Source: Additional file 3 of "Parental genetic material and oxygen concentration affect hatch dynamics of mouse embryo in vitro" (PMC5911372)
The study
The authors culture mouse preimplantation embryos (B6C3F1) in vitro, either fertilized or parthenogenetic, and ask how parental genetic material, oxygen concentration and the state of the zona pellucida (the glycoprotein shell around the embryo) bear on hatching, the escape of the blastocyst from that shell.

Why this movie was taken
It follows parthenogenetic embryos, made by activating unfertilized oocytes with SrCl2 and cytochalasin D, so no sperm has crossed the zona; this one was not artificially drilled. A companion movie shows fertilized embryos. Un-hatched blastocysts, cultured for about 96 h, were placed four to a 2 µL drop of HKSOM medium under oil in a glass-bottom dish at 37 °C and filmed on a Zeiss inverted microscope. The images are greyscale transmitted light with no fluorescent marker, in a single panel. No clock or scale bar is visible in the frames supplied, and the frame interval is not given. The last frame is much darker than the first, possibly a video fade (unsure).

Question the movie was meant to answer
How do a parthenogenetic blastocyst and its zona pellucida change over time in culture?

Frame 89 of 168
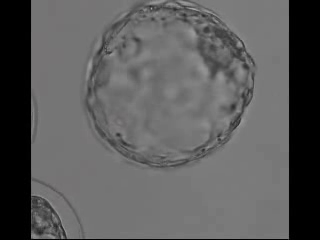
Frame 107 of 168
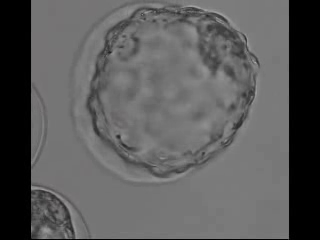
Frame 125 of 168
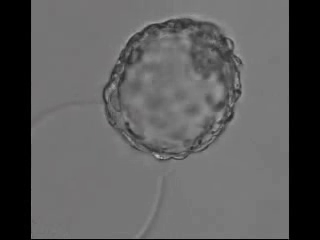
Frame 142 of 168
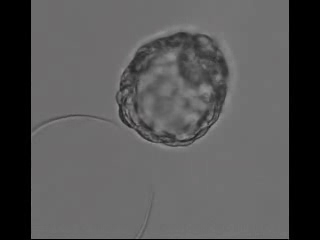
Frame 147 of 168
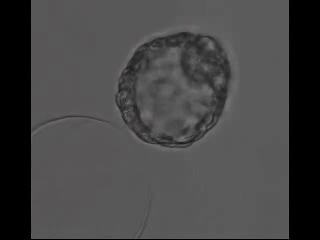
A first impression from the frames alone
An undrilled parthenogenetic blastocyst escapes through a wide opening with no visible neck. Seen: the embryo stays nearly round throughout escape, and the shell ends as a broad open curve beside it. No dumbbell or narrow herniating neck appears in the supplied frames. Known: mouse blastocysts hatching in vitro often squeeze through a restricted opening and form a figure of eight. Inference: without a sperm-made slit or drilled hole to localise failure, the shell may yield as a long split or large cap. A neck pointing along the optical axis could be missed.

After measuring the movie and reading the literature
Sperm-free mouse embryo bursts out without a neck
In one film, a mouse embryo made without sperm slips out of its shell through one wide gap while staying almost round, a sudden style of hatching that its authors already describe and that fertilized mouse embryos also show.

Before implantation a mouse blastocyst must leave the zona pellucida. It can squeeze through a small hole, forming a figure of eight, or exit through a wide gap. The first reader saw the second mode in one parthenogenetic embryo and guessed that, with no sperm slit or drilled hole, the shell splits broadly. The decisive tests of that cause, opening widths in many embryos and three-dimensional imaging, cannot be run here; the one relevant test that exists, drilling, came out against it.

The observation holds for this one embryo. It swells steadily, changes abruptly between frames 69 and 71, and slides out mainly between 107 and 111. Its outline narrows in plane by at most 1.5% in 17 of 17 frames. The control needs care: the same measure failed on 5 of 6 automated fertilized masks, but found waists of 12.5% and 7.8% on hand-traced outlines. The empty shell lacks rim over about 63-77 degrees, 0.52-0.62 of its diameter. A constriction along the viewing axis cannot be excluded, since the opening seems partly tilted at frame 109, and the shell top is clipped.

The interpretation is not supported. Its premise is sound: in water, cytoplasm leaks from at least 3 of 4 fertilized and 0 of 4 parthenogenetic embryos. Yet in the single drilled embryo filmed, cells emerge at the hole and the shell then opens elsewhere in a broad gap, with a waist of at most 4.5%. The authors report this and conclude that the breach is not the main cause. The fertilized shell also ends widely open, 0.37 to at most 0.57 of its diameter. One shell of each kind, seen at unknown angles, cannot show whether widths differ; route and speed differ visibly.

The source already gives the contrast: about 42 h with dumb-bells in fertilized embryos, about 6 h and sudden in parthenogenetic ones, and Fig. 4a agrees. It does not measure opening width. Wide exit is a named class, U-shaped hatching: 168 of 270 and 173 of 275 fertilized, cultured blastocysts in PMC4682972, but only 12 of 95 in PMC5383253. An unpierced shell is thus not required.

I judge this a real, ordinary event, largely reported by its authors. Why parthenogenetic shells give way suddenly is untested here.

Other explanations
1. Absence of a sperm slit makes the shell split widely (about 10% as main cause). For: the 1 fertilized embryo has a neck; leakage differs as the idea requires. Against: the drilled embryo still bursts elsewhere; fertilized embryos hatch U-shaped too.
2. A constriction along the optical axis was missed (about 15%; compatible with the best explanation). For: single focal plane; oblique lines at frame 109, probably the tear rim. Against: the final rim gap is broad in plane.
3. A brief neck between images or off the clipped top edge (about 5%): escape takes two image steps. A long-lived in-plane dumb-bell is excluded in the visible field.
4. Final opening width differs between embryo types (undecided). Against: fertilized shell about 44 deg (0.37 of diameter) at frame 566 and at most 70 deg (0.57, partly hidden) at frame 470; drilled shell at most about 60 deg (0.50, poor fit); main 0.52-0.62. For: the clearest fertilized value is smaller than the main one. With 1 shell each nothing can be concluded; projection angle alone could do this.
5. Compression or splice artefact (under 5%): paired frames and fades exist, but embryo and shell move coherently.

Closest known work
PMC5911372 (source, opened): nearest; same movie, sudden burst versus dumb-bell, and the drilling test. Left as new: only a rough opening width and neck depth from single embryos.
PMC4682972 (passages opened): defines 8-shaped (two blastocoels, opening under 25 um beyond 12 h) and U-shaped (one blastocoel, opening beyond 25 um within 12 h) mouse hatching; U-shaped 62-63% of expanded blastocysts in two cultured groups and 81% of in-vivo-developed ones. Same broad exit; embryos are fertilized.
PMC5383253 (passages opened): 74 of 95 8-shaped and 12 of 95 U-shaped among hatching IVF blastocysts; some pass from 8 to U, as the fertilized movie appears to. No parthenogenetic embryos in the passages read.
PMC8564066 and PMC3606362 (search results only, not opened): mouse embryos with drilled or lasered openings.

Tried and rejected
Automated waist detection on the fertilized movie failed in 5 of 6 frames; replaced by hand-traced outlines through the same measure. The first rim test used a window that caught the embryo edge at 296-328 deg; repeated with a narrow window and an inner strip. Circle fits at main frame 117 and drilled frame 280 were poor (residuals 5.1 and 8.1 px). No conversion to micrometres or hours: no scale or frame interval in the movies. Searches for parthenogenetic, sperm-injection and shell-rupture work found no closer measurement.

